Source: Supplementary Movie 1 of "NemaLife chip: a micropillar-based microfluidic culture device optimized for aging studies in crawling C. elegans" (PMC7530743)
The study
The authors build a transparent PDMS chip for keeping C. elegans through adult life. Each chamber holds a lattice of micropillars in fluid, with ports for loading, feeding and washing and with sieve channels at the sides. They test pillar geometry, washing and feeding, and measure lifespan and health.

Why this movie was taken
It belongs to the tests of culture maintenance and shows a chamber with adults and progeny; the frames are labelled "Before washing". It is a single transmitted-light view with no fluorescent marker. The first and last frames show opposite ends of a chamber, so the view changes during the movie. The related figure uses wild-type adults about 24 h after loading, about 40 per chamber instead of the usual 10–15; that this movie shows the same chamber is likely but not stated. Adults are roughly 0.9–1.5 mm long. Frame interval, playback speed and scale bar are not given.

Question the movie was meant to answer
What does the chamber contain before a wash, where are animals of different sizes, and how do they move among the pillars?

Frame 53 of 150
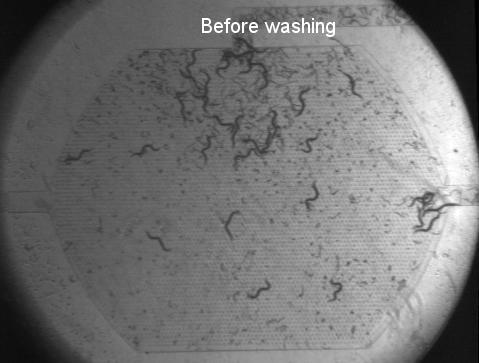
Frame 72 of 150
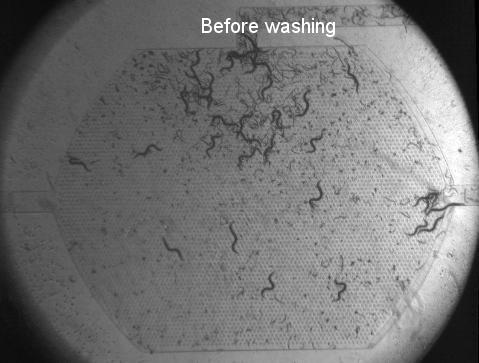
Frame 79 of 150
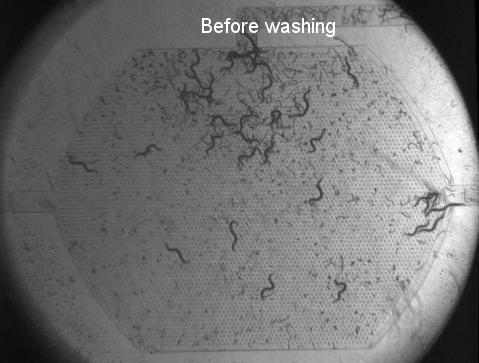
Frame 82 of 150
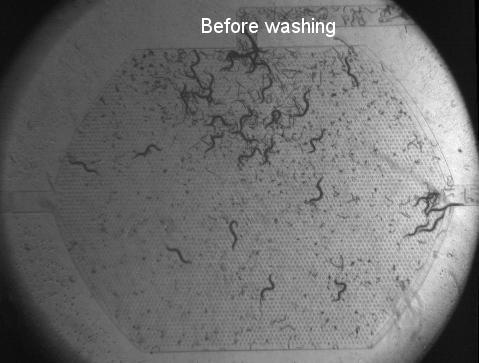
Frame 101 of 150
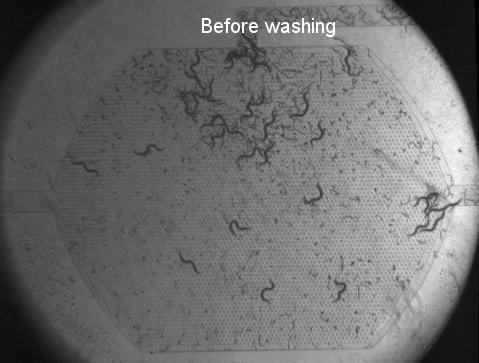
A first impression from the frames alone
A moving larva gives the motionless adult a natural touch test, and neither it nor a rigid larva-sized neighbour visibly responds. Seen: the adult keeps the same tight wave. A thin straight body just beside it, on the side toward the side channel, stays in one place from about frame 39 to 101. Between frames 60 and 101 a slender flexing larva appears to approach the straight body, form a U with it, cross it, pass close to the adult and straighten on the adult's far side. Neither neighbour visibly changes. Known: an active adult often moves when touched, though not after every light contact. Inference: because the larva moves freely there, the pillars and fluid do not immobilise every worm, so death, deep quiescence or size-dependent trapping of the adult becomes more likely. The straight body could be a dead or resting larva, a shed cuticle or a fibre. For an ageing chip, an unrecognised dead or trapped adult would distort survival counts.

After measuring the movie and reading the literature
The "motionless" worm is swinging one end
One adult worm taken for dead or trapped keeps its body still but repeatedly swings one end, and although a young worm passes close by, contact is neither shown nor excluded, so this was not a touch test that the adult failed.

The tests that would settle this could not be run: no pharynx is resolved, focal depth is unknown, and nobody touched this animal. What remains is one adult, one passing larva and one straight body.

The first reader inferred that the adult might be dead, deeply quiescent or trapped because neither it nor a straight neighbour reacted to a larva. The larva and both still neighbours are real; the adult's lack of movement is not.

While the camera is fixed in frames 57-102, the adult's trunk and the straight body stay within 0.1 pixel. But the adult's lower tip swings over 22 degrees while its other end varies by half a degree, with 4 separate excursions in frames 57-89. Over the whole window none of 49 static specks fluctuates as much; four crawling adults do, and a fifth is also nearly still. The control is not perfect. With equal boxes, 3 of 49 specks match the tip in frames 57-80, and in frames 45-51 the comparison fails because the view was still settling. The case therefore rests on the coherent bend seen frame by frame and the steady opposite end. The first reader named small head or tail movement as a refuting result. That the swinging end is the head is inference.

The touch test is also unproven. The larva's smallest gap to the adult is 3.2 pixels with one threshold and 1.4-2.0 with looser ones, so contact is neither shown nor excluded. It crosses the straight body's image in frames 80-88, which does not prove contact at the same depth. Earlier, in frames 12-21, another passing larva overlaps the adult's tip; by eye the tip was already moving, so no response can be read.

Movie 2 appears to show the same chamber. By eye the adult's site is empty, though patch correlation cannot confirm that and flow may have moved the animal. Permanent trapping is less likely, not excluded.

The tip is quieter in frames 90-102, near the larva's closest approach: one event, chosen afterwards, and weakened by the speck comparison.

The paper uses this movie only to show adults with progeny. Figures 1, 3, 6 and 10 and the supplement do not report this adult; Figure 10 marks a pause in a crawling worm. The nearest known result is the "weak movement" class in PMC9524676, with "body immobile but head mobile" in PMC7252393. Nothing new is left beyond one example. Verdict: most likely an ordinary live, paused adult; low interest.

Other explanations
1. Dead adult. For: trunk fixed to 0.1 px. Against: repeated swings of one end only. About 0.05.
2. Dead adult whose tip is pushed by a small worm or flow. For: a larva overlaps the tip in frames 12-21. Against: 4 swings in frames 57-89 with the tracked larva away from the tip; an unseen small animal is not ruled out. About 0.05.
3. Live but physically trapped. For: stationary through all frames where it can be seen. Against: other adults crawl in the lattice, pillars yield and clear the floor by about 25 um, site empty by eye in Movie 2. Not excluded, about 0.1, and compatible with the animal being alive.
4. Deep sleep-like quiescence. Against: head movement is absent in full behavioural quiescence. About 0.05.
5. Compression or pillar interference. For: some speck boxes vary as much in some windows. Against: coherent bend, other end steady at 0.5 deg. About 0.03.
6. The travelling larva is several animals. Against: one continuous track. About 0.05.

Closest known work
Nearest: PMC9524676 (opened by keyword) defines "weak movement": fixed in one place with repetitive head and posture changes, separate from non-moving and dead. Same: the kind of behaviour. Different: ageing worms on plates.
PMC7252393 (opened by keyword) scores "body immobile but head mobile" and warns that centroid tracking misses small head movements. Same: category and pitfall. Different: sleep on agar.
PMC11756856 (opened by keyword): contacts among crowded worms as a mechanical stimulus. Different: long exposure, not single encounters.
Not opened, abstracts only: PMC7660079 (live but barely moving worms in pose-based lifespan scoring); PMC3614513 and PMC8932558 (touch-evoked escape).
Left as new: nothing beyond one further example in a pillar chip.

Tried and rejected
- Whole-adult registration shows a still trunk and misses the tip; tip angle and SD with controls used instead.
- Registration of Movie 2 by scaling failed on a code error; single-feature matching gave scattered offsets; pooled debris correlation worked.
- Identity of the straight body in Movie 2 (0.36-0.47) and absence of the adult (0.39-0.63) cannot be decided by patch correlation.
- Tip angles in frames 1-12 are noisy and the speck control fails in 45-51; both windows dropped as measured evidence.
- Fourier pillar spacing was inconsistent, so no gap is given in micrometres.
- "No contact" was rejected as too strong after varying thresholds.

